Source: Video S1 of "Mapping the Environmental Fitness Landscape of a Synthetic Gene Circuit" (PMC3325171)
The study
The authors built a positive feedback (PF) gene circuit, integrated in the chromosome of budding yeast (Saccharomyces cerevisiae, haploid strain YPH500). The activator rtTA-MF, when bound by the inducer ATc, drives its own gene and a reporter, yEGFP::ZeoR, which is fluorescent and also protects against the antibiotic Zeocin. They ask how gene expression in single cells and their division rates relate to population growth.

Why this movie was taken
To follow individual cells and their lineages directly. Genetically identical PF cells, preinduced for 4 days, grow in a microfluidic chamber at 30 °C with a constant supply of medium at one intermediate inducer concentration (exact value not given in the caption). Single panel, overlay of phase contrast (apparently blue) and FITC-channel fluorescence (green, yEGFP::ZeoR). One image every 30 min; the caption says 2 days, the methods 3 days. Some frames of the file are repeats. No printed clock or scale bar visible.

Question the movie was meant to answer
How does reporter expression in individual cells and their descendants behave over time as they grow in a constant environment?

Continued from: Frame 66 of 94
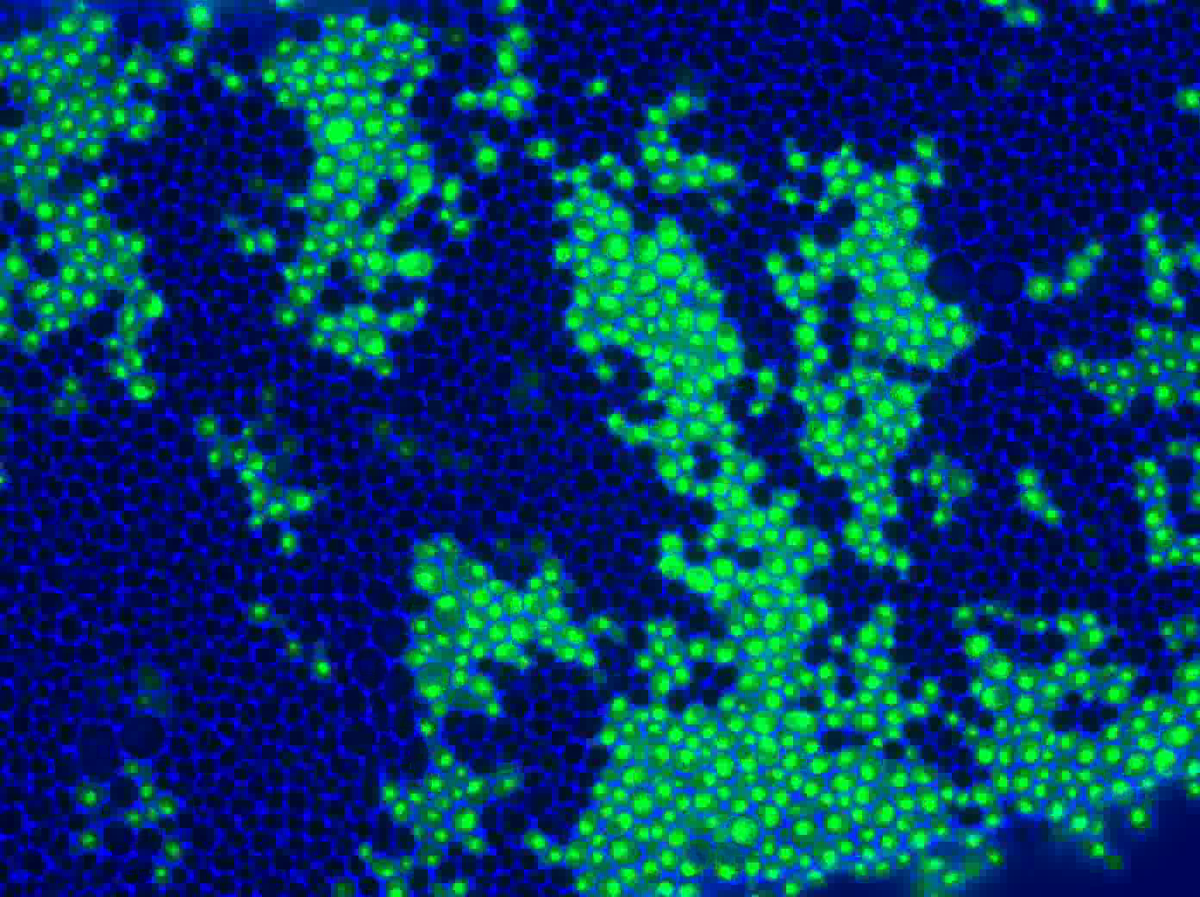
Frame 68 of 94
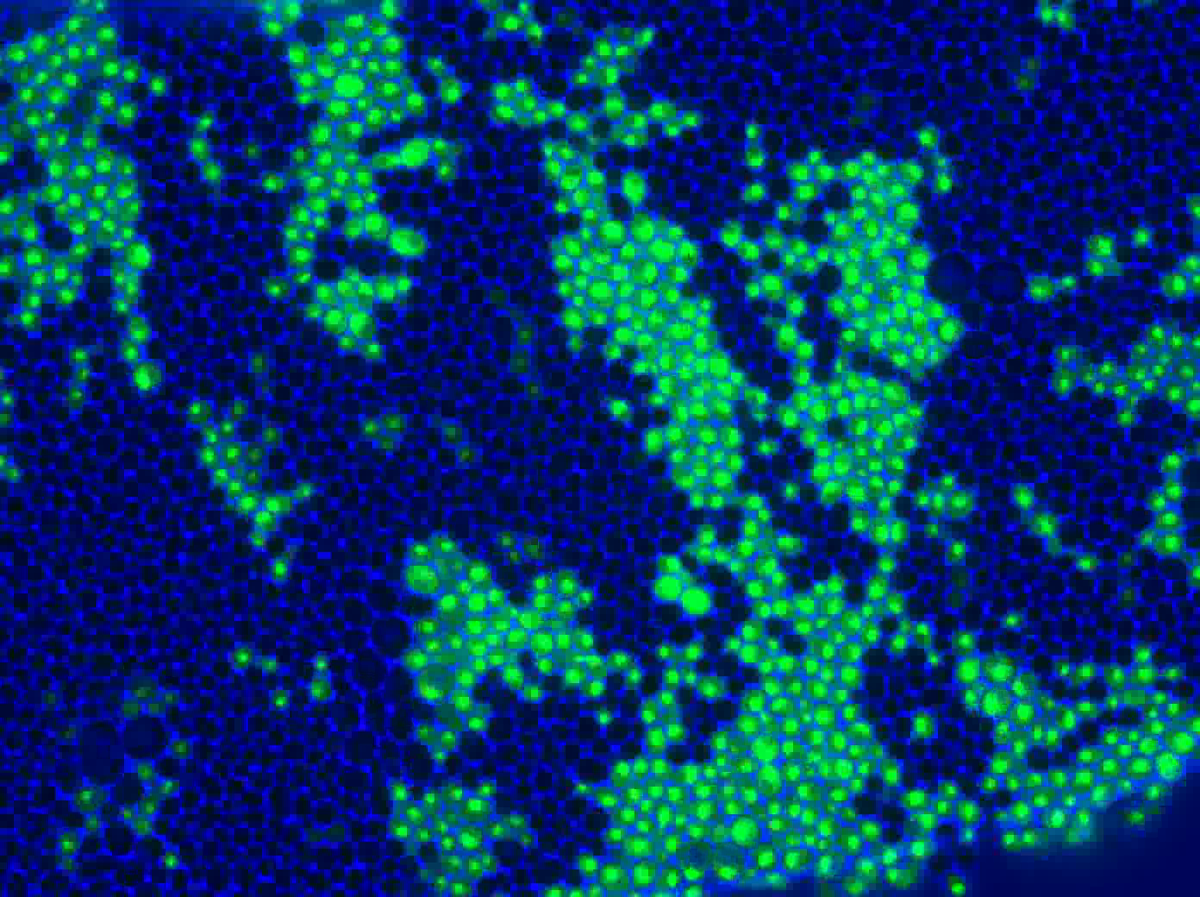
Pressure from growing, packed cells now breaks the central ON column just above the lower ON mass. Dark cells enter first from the left as the neck narrows, leaving only a loose chain of ON cells across it. Meanwhile the right-hand ON column lengthens downward until a thin file reaches the same mass, so flow joins ON groups as well as splitting them. Within the lower mass, a dark pocket widens on the right. Two oversized ON cells at the break shift only slightly while their ON neighbours move away, again fitting cells wedged under the ceiling; they remain bright among dark cells.

In the large OFF colony, the short string near the lower left now shows about five ON cells instead of three, and a faint pair farther up has become a slightly brighter trio. Division of activated cells, or kin crossing the detection threshold, could explain both. I see no clear ON-to-OFF reversal: the break comes from rearrangement, not loss of expression.

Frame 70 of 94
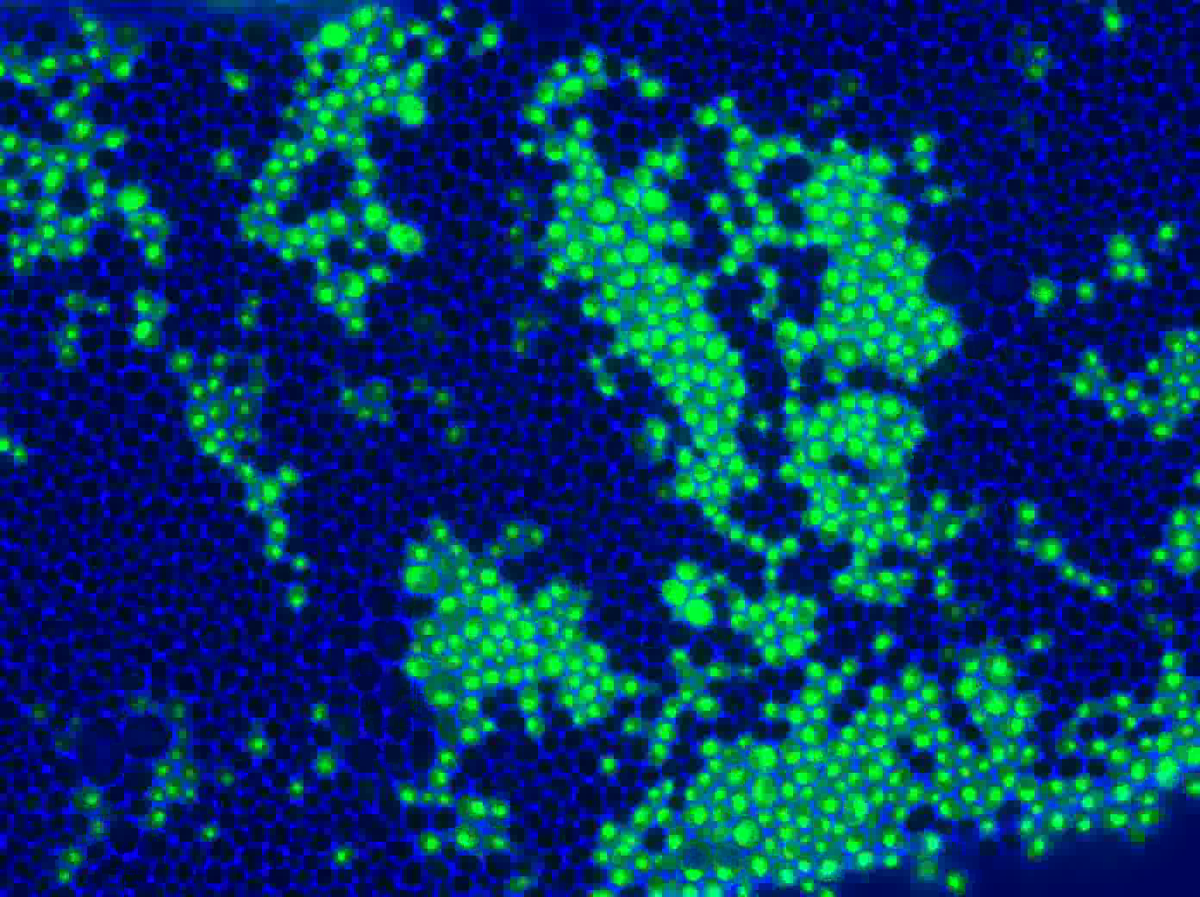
Outflow toward the open lower edge now rearranges ON and OFF lineages faster than either state visibly changes. The dark pocket in the lower ON mass moves toward that edge and is gone by the end. Its OFF cells were probably swept out or dispersed rather than activated, because the pocket travels as a dark group while the ON groups on either side close together behind it. The thin file joining the right-hand ON column to this mass, which I noted last time, lasts less than half an hour. OFF cells then spread into a band that strands a small ON patch beside the oversized ON pair. The bottom-left ON group also shrinks, mostly as cells move toward the field edge, so its loss is not evidence of switching OFF.

In the large OFF colony, the short ON string scatters but its cells stay fluorescent. Faint cells capping the lower-left ON patch brighten, consistent with activation. The faint trio farther up becomes four cells but remains below established ON brightness, so its feedback is either slow or not yet locked in.

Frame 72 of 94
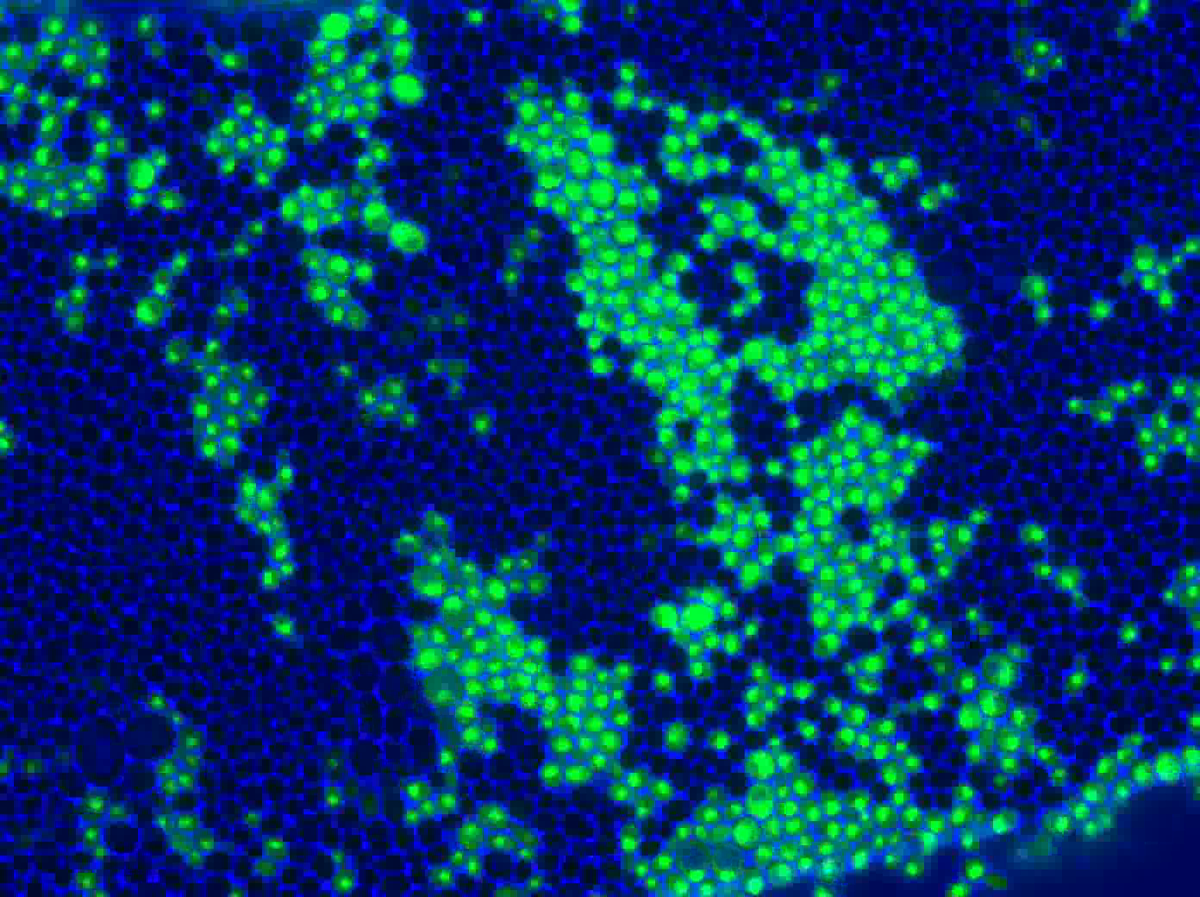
OFF cells now infiltrate the upper part of the lower ON mass, breaking it into single ON cells and small clusters, mostly in the first half hour, while the rest shrinks toward the open edge. The dark cells among them almost certainly moved in: a stable reporter fades by dilution, roughly halving per division, so switched-off cells would pass through dim stages rather than go dark between images, and damage would not be expected to strike so many cells at once. The stranded patch beside the oversized ON pair also scatters, yet the pair stays put and the dispersed cells stay bright.

The same flow brings lineages together. The tip of the central column moves down to meet the right-hand column, and higher up ON cells close around a pocket of dark cells. Less than one doubling probably fits in this hour, so transport dominates.

Inside the large OFF colony, one faint cell brightens steadily, and the former faint trio, now four or five cells, brightens clearly toward the level of established ON cells, suggesting their feedback is taking hold.

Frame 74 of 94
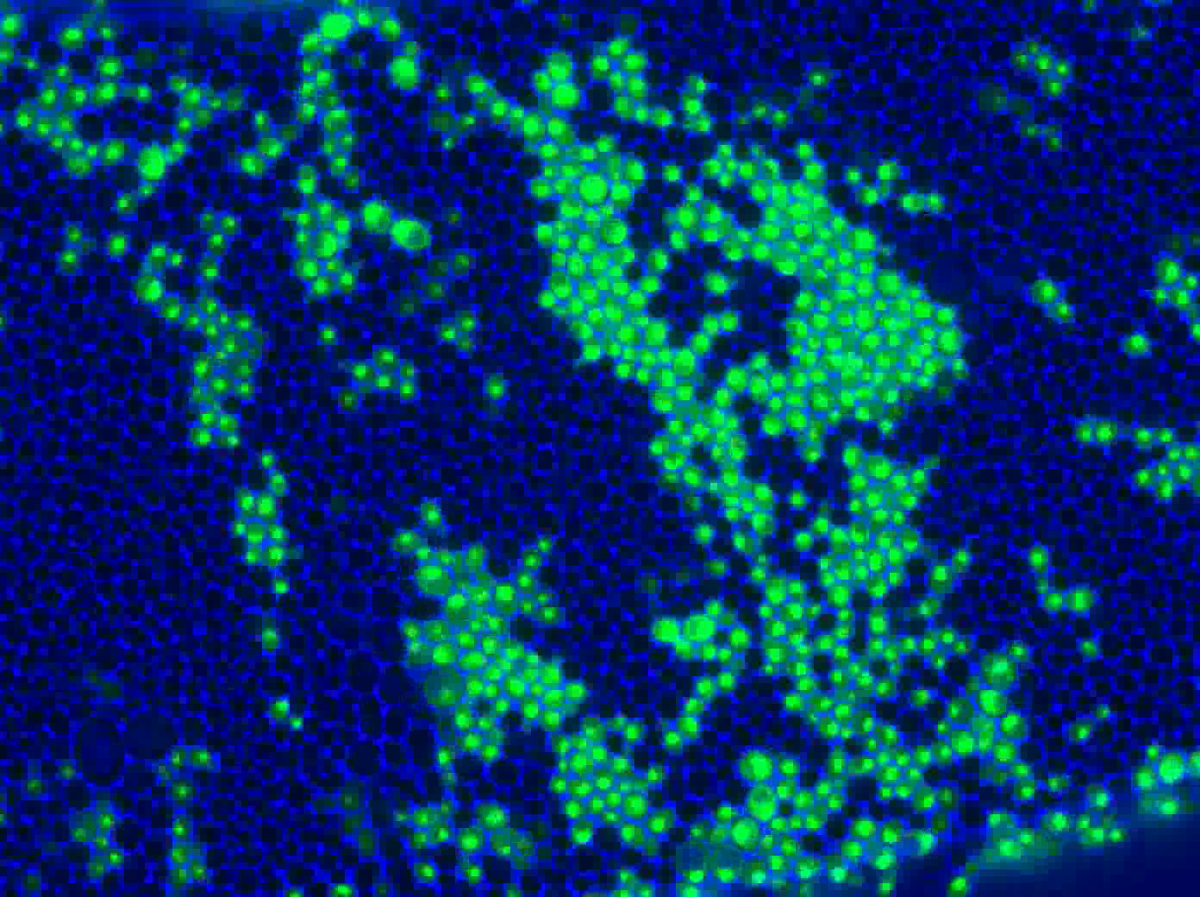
Continued division in the packed sheet keeps splitting ON families, and OFF cells now break up the groups nearest the wall. The ON group between two oversized ON cells stays compact for the first half hour, then dark cells fill its middle and leave a thin arch. The oversized cells barely move. The central column briefly reaches the upper edge, then frays as dark cells enter its top and open the arc around the enclosed OFF pocket. Its link to the right-hand column parts and re-forms as a thin file, so such contacts say little about kinship. The lower-left ON patch nearly pinches in two. Dispersed ON cells stay bright throughout, so this is mixing and outflow, with faster OFF division possible but unproven.

Inside the large OFF colony, the group that began as a faint trio is now a cluster of six or seven, several of them as bright as established ON cells, which fits division with feedback taking hold. Very dim cells left of the stationary oversized ON pair could be activating or diluting their reporter.

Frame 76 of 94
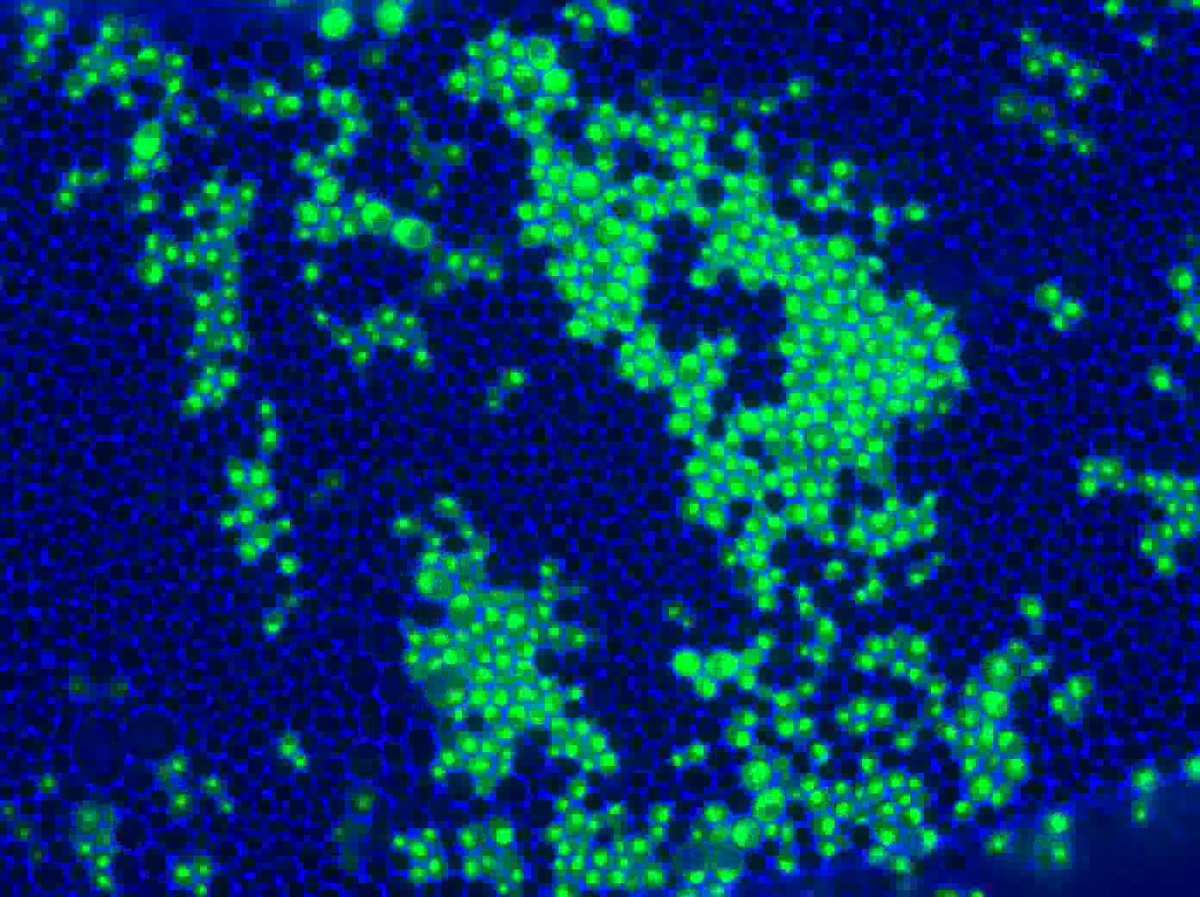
Pressure in the packed sheet both fuses and breaks up ON families. The central column's lower end broadens its contact with the right-hand ON mass, and ON cells close again above the OFF pocket, which stays dark. Below, OFF cells cut through the tail that ran toward the open edge, leaving a small ON patch and scattered cells. The lower-left ON patch separates almost completely from its lower lobe, which moves outward, and ON cells lining the open edge thin out, probably swept away.

Wedging now looks temporary: the oversized ON pair I called stationary shifts mainly in the first half hour, and a large ON cell near the wall probably moves beside another. All stay bright.

Inside the large OFF colony, the cluster of six or seven ON cells now shows roughly eight. A few new buds could supply that within an hour, with kin crossing the detection threshold or drifting in also possible. Some members remain dimmer, and I see no clear reversal to OFF.

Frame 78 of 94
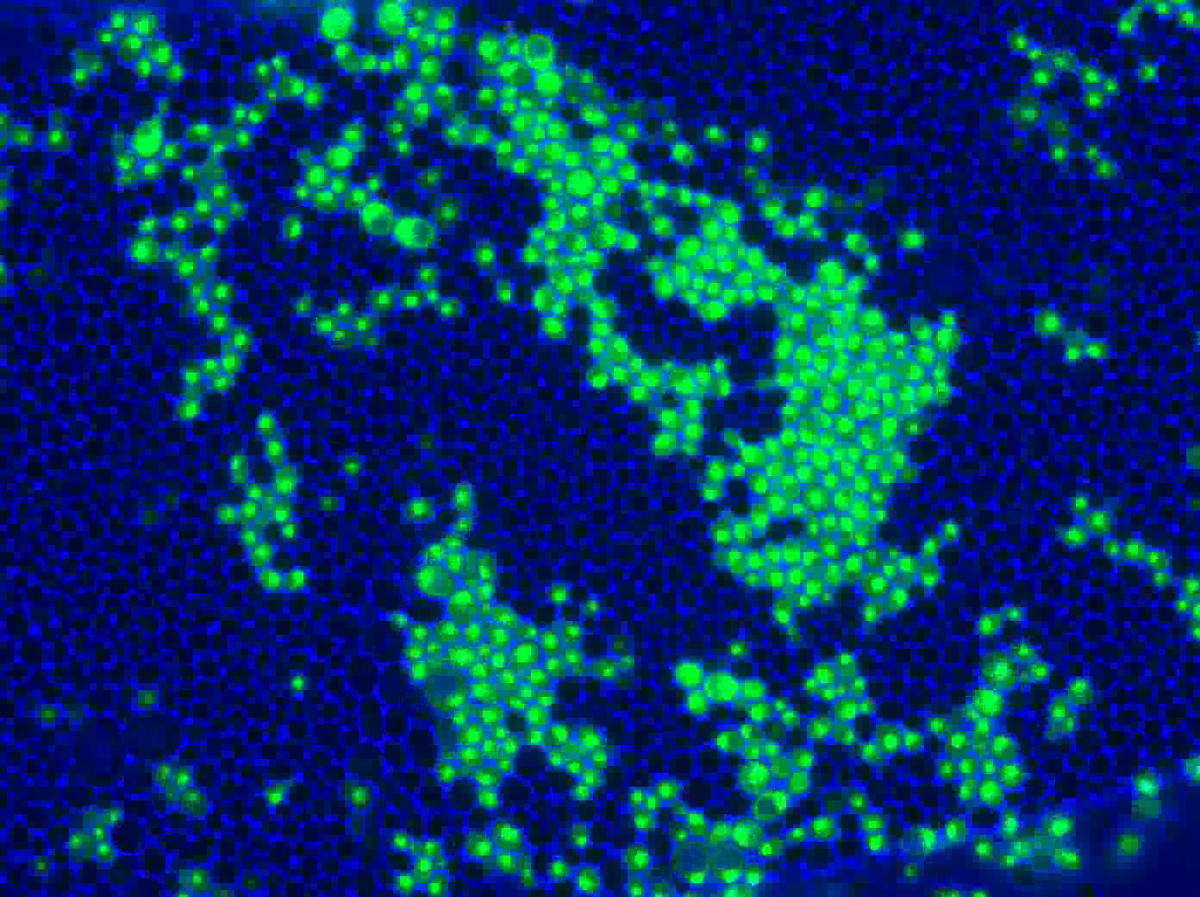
Growth pressure is now shearing the central ON column away from the right-hand ON mass, undoing the broad contact I described last time. Its lower end thins during the first half hour, then OFF cells cut through, leaving the enclosed dark pocket open on that side. Above the pocket, ON cells also loosen to a thin file. The pocket's cells stay dark beside ON neighbours, while the right-hand mass squeezes out some dark cells and becomes more compact.

Mostly in the second half hour, bright ON cells fill the space between the column's top and two oversized cells by the wall. They appear too quickly for division and without a dim stage, so they were probably carried in. ON cells near the open lower edge thin out, consistent with continued outflow.

In OFF territory right of the column, mixed bright and dim cells persist, so slow activation remains plausible. A small isolated pair leaves its place, probably carried toward the column, so I do not count it as reversal.

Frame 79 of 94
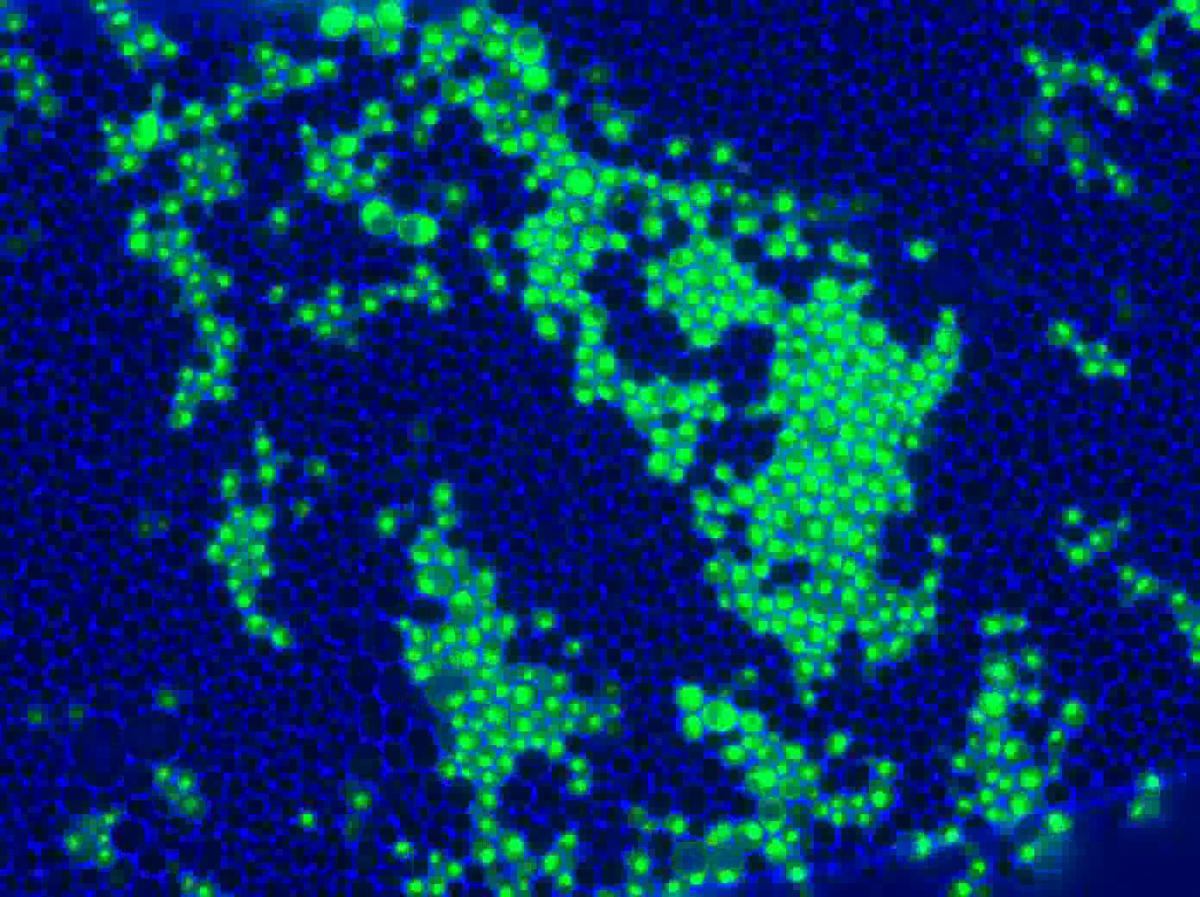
Outflow toward the open lower edge now stretches the right-hand ON mass within a single half-hour step. Its lower end pushes outward while OFF cells dent its outer flank, so the mass lengthens and narrows there. That deformation, in much less time than a typical yeast division, points to transport more than growth. A small slit of dark cells inside the mass travels with it and stays dark, again showing that rtTA from surrounding ON cells does not activate them.

Closer to the edge, the compact ON cluster beside the oversized pair breaks up. Its cells probably joined the file now streaming outward or were swept away, and OFF cells take its place. The pair itself shifts only slightly. The central column's detached lower end also moves downward without rejoining the mass.

In OFF territory, very dim cells persist without clearly brightening, so activation there remains slow or incomplete. I see no clear reversal.

